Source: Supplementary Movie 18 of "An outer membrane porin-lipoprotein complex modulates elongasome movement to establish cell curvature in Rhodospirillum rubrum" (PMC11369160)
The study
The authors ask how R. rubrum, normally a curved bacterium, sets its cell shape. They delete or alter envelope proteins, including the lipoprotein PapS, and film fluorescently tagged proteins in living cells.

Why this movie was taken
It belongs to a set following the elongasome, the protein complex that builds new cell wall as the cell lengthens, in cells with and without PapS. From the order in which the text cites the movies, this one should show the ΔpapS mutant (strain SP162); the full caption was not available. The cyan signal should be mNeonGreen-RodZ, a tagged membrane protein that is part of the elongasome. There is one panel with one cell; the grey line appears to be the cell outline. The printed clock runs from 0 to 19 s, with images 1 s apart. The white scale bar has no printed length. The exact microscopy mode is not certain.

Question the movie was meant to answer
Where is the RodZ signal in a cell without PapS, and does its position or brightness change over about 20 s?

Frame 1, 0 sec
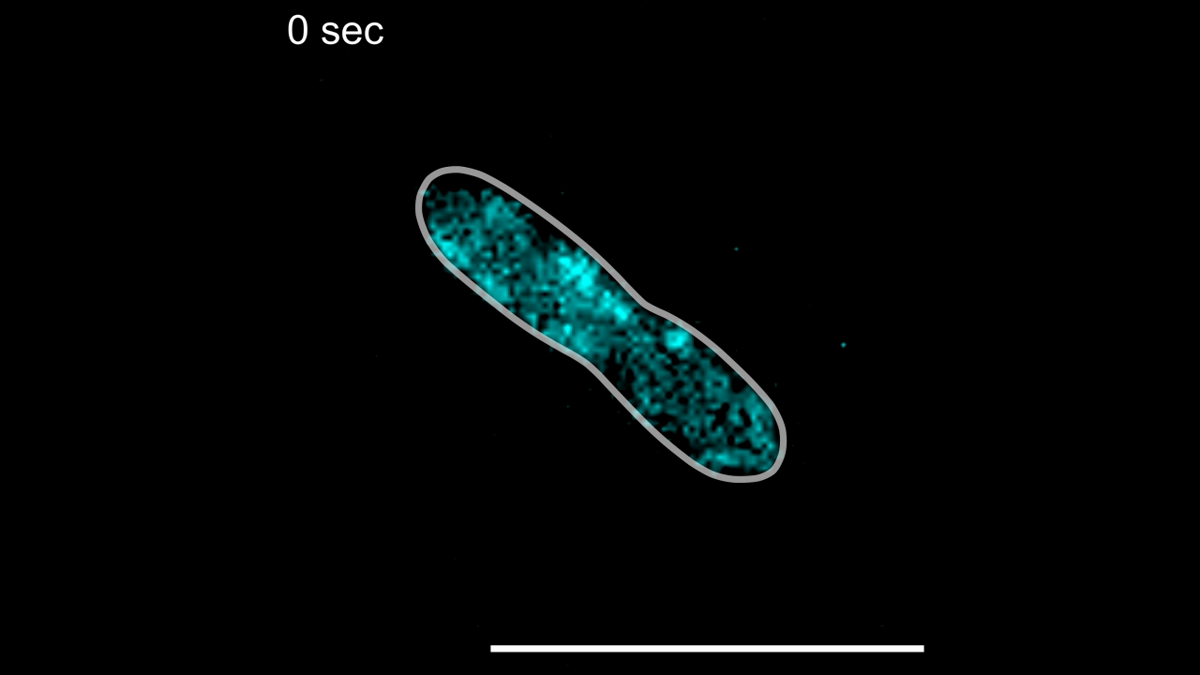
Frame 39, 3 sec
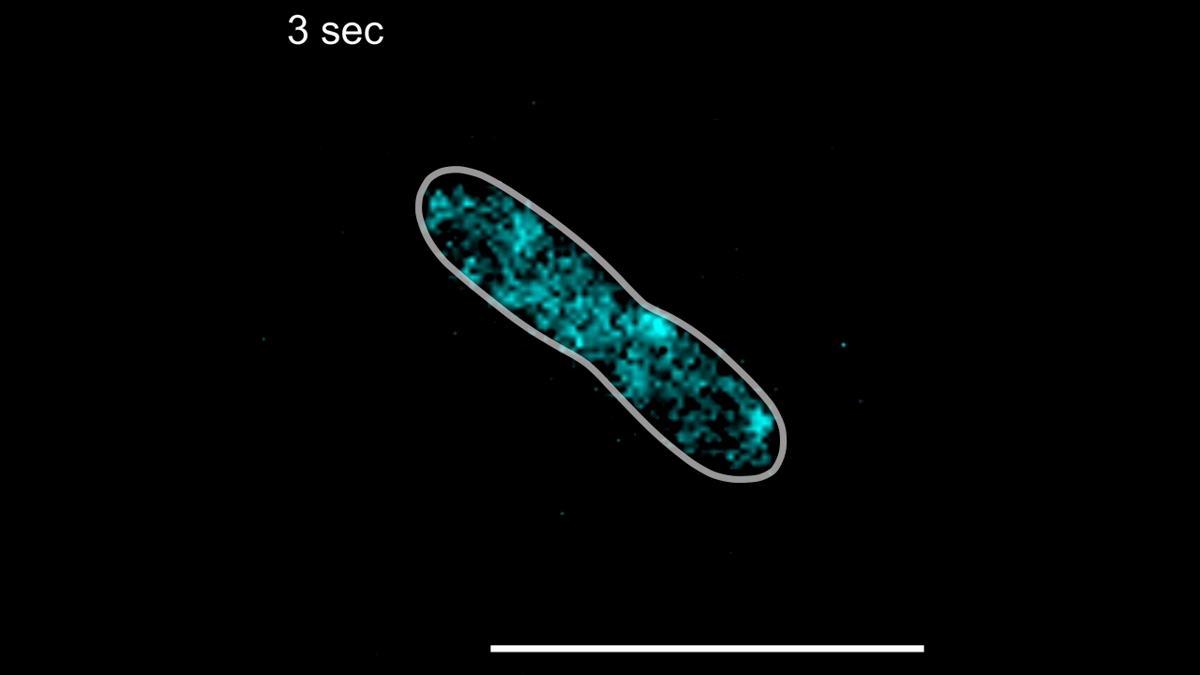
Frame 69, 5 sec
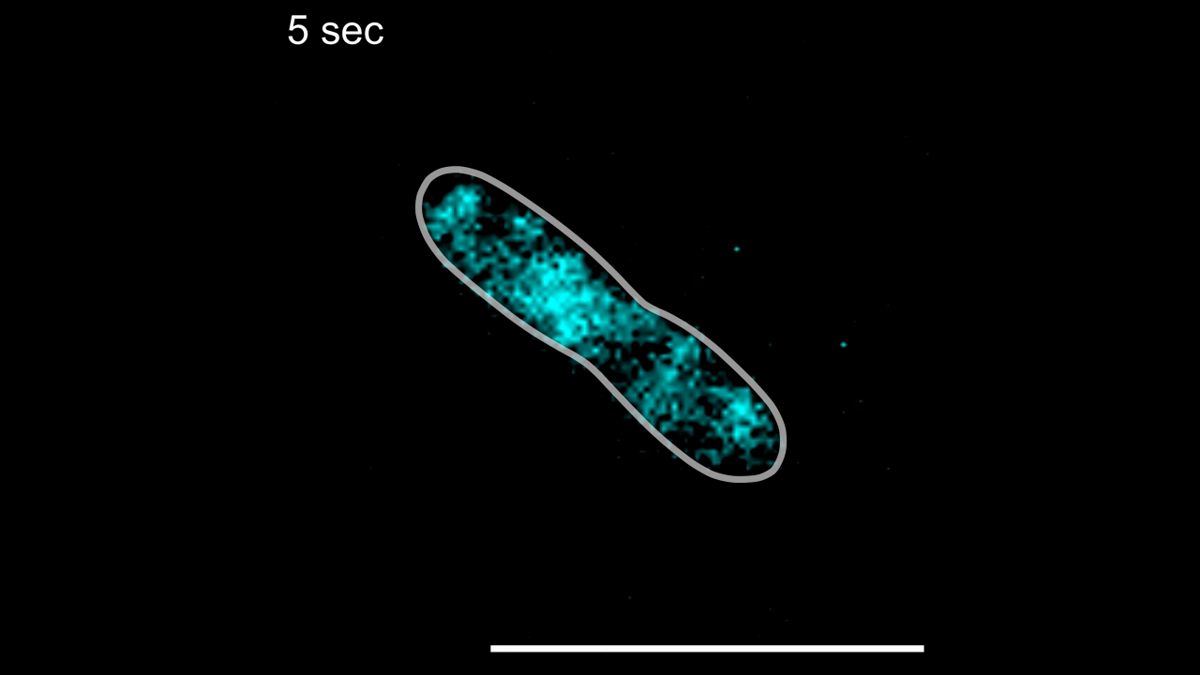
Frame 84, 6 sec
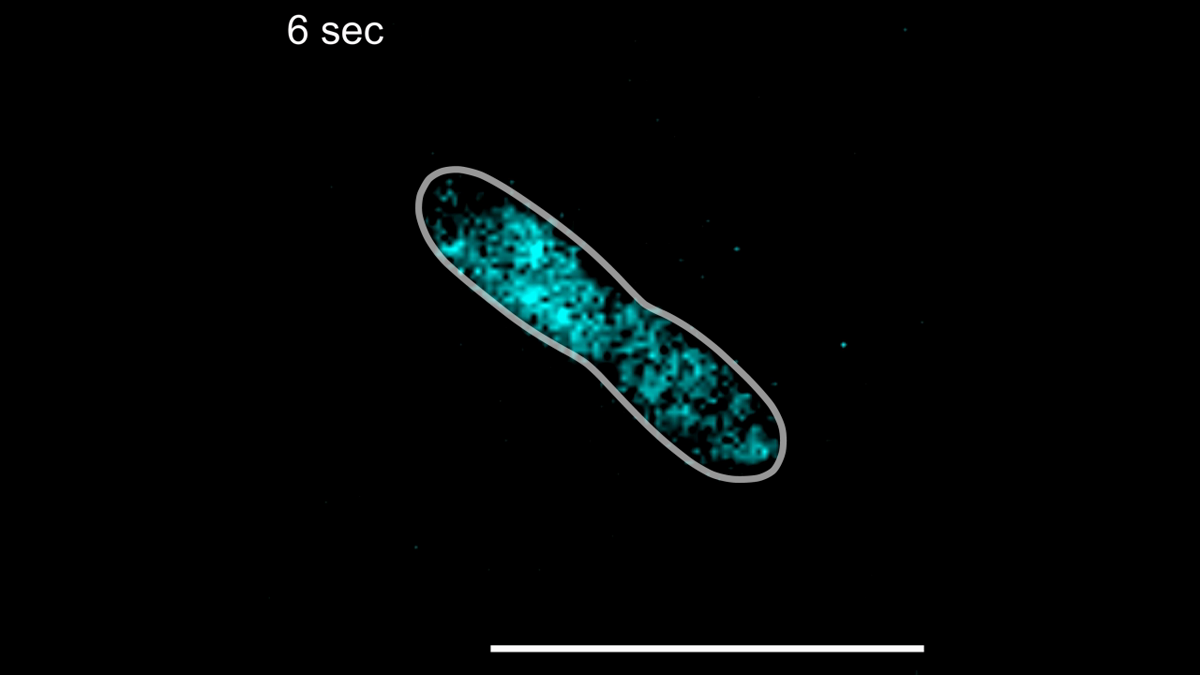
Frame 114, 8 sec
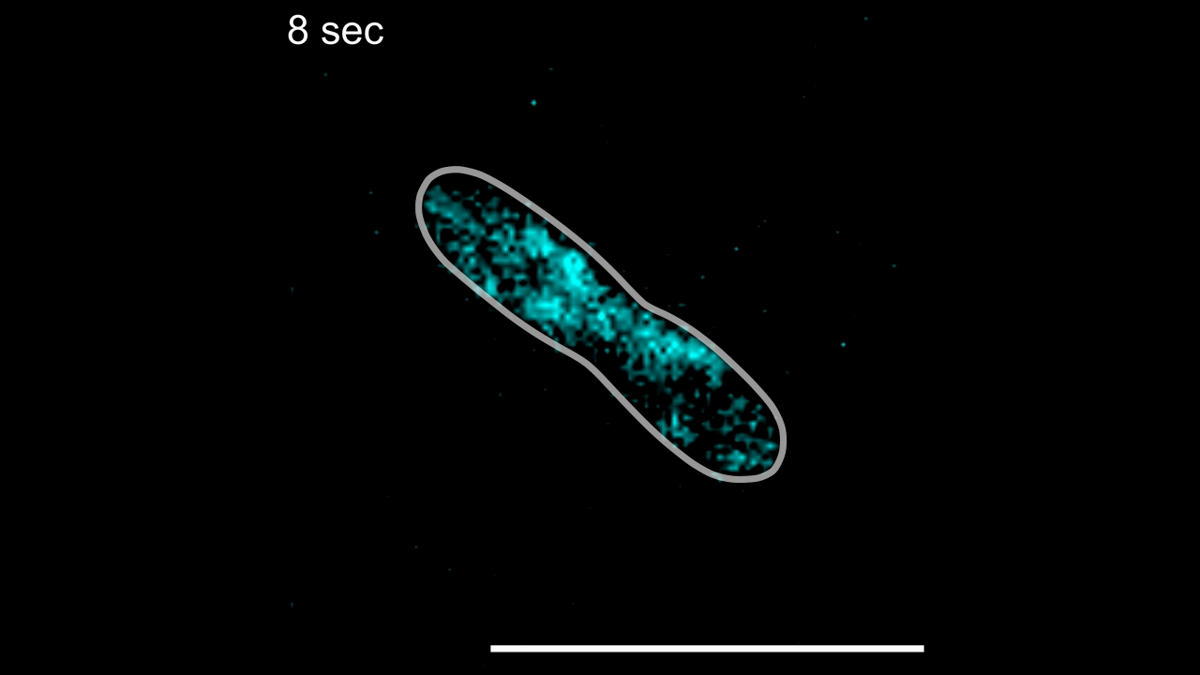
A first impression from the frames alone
RodZ in the presumed ΔpapS cell loses its coarse position within a second. Seen: the brightest region moves between the richer half, the neck and the other half, and both flanks, with no retained pattern. The notes report a one-second coarse correlation of 0.62 here against 0.97 in the likely PapS-containing counterpart, where the brightest patch stays on the outer curve. Inference: PapS may hold an elongasome scaffold in place as well as biasing it toward one side. Stable wild-type localisation could then be retention on the second scale, from which a lasting curve could be built. Lower signal, bleaching and display rescaling would also lower the correlation.

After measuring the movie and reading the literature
Without PapS, wall-building patches rearrange within seconds
In one filmed Rhodospirillum rubrum cell lacking the protein PapS, bright patches of the wall-building protein RodZ partly rearrange within one to two seconds, whereas in one filmed normal cell the brightest patches stay on the outer curve for 19 seconds; the source paper already reports and explains this difference.

R. rubrum is a curved bacterium. Its lipoprotein PapS lines the outer curve, and RodZ marks the elongasome that inserts new wall. The first reader said that without PapS the RodZ pattern loses its coarse position within a second, and suggested that PapS holds elongasomes in place.

Limits first. The one-second comparison is one mutant cell against one wild-type cell. Fixed cells, FRAP of RodZ, real photon counts and matching for focus or division stage could not be done. The mutant cell is constricting.

The numbers are right. Captions confirm the strains, and the movie holds 20 distinct images. Successive mutant images correlate at 0.61, falling to 0.48 at 2 s and 0.34 at 5 s; wild type gives 0.97, 0.95 and 0.91. The brightest spot jumps more than 0.5 µm in 8 of 19 steps without PapS and 1 of 19 with it.

The wording is too strong. Correlation levels at 0.3-0.5, and one half is at least as bright in 20 of 20 images. Only part of the pattern is lost. Removing each cell's average image narrows the gap to 0.27 against 0.64.

Noise does not explain the one-second gap: degraded wild type keeps 0.96, and 0.91 at eight times the estimated mutant noise; a frozen mutant image keeps 0.97 and 0.81, against a real 0.60. Drift correction reaches only 0.67. Noise was estimated from processed display pixels and is approximate. At two minutes, 7 mutant and 5 wild-type regions have medians 0.54 and 0.82. Noise explains part of that: matched wild type falls to 0.72-0.78, and single regions then touch.

The cause is not tested by these movies. The paper's explanation, trapping by PapS, is the best one because of its tracking: the diffusive fraction rises from 32.1% to 50.3% at the cell centre, and wild-type mobility is lower at the outer curve. Some evidence sits less easily: mobility also rises in planes with little PapS, mutants are also straight, and the RodZ tag itself reduces wild-type curvature. That retention builds lasting curvature is the authors' model.

The result is published. The text calls mutant foci considerably more dynamic; Figure 9a,b plots one-second kymographs and Supplementary Fig. 15a,b prints these same two cells. Besides the source, the nearest paper opened is bactofilin keeping RodZ out of the Hyphomonas stalk. What is left is a correlation value and a noise check. Verdict: real but partial, in the source paper, low interest as new.

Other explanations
1. Fewer photons or bleaching, ~5% as main cause at 1 s. Estimated noise variance/mean is 10.9 in ΔpapS and 2.2 in wild type, so ΔpapS is noisier. But a static ΔpapS image at that noise keeps 0.97 (0.81 at 8x), degraded wild type 0.96 (0.91 at 8x); real ΔpapS 0.60. At 2 min noise explains part of the gap: 0.82 falls to 0.72-0.78 against 0.53.
2. Display clipping, ~3%. Up to 3.2% saturated pixels, zero pixels 11% to 47%; correlation is already low in the first 3 s (0.74, 0.68, 0.58) and floor-clipped wild type keeps 0.92-0.96.
3. Drift, ~1%. Best shift up to 0.52 µm lifts 0.61 to 0.67 only; silhouette centroid moves ≤0.2 µm.
4. Focus or out-of-plane membrane, ~4%. Widefield cannot separate circumferential from in-plane motion; no z data.
5. Straight shape rather than missing PapS, ~5%. Not separable in these movies. A straight cell with PapS would be needed.
6. Division stage, ~2% as main cause. Not excluded for this 1 cell; mostly unconstricted cells of Movie 19 agree in direction, but only at 2 min.

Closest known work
Nearest: PMC11369160 (source; opened): same cells, comparison and conclusion. Left as new: only a lag-correlation number, a noise-matched check, and the note that retention is partly kept.
PMC10945521 (opened, passages): bactofilin in Hyphomonas neptunium keeps YFP-RodZ foci out of the stalk; same idea of a shape protein restricting RodZ, but by exclusion, over the cell cycle, in another species.
PMC5876373 and PMC6052060 (not opened): RodZ alters MreB curvature preference in E. coli; different question.
PMC8938487 (not opened): Bdellovibrio curvature by an outer-face enzyme, not elongasome trapping.

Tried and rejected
Rejected as the cause at 1 s: repeated frames, smoothing scale, shot noise, lower signal and floor clipping up to 8x noise, rigid drift. Noise matching of the 2-min pair was added: it leaves a median gap but removes the clean separation between regions. Time-mean subtraction narrows the 1-s gap to 0.27 vs 0.64 and is biased negative with 20 images; it is reported, not used to conclude. Five-of-five limit not reached for movies (3 opened); no other 1-s RodZ movie is captioned. Four literature searches found no other report on PapS.

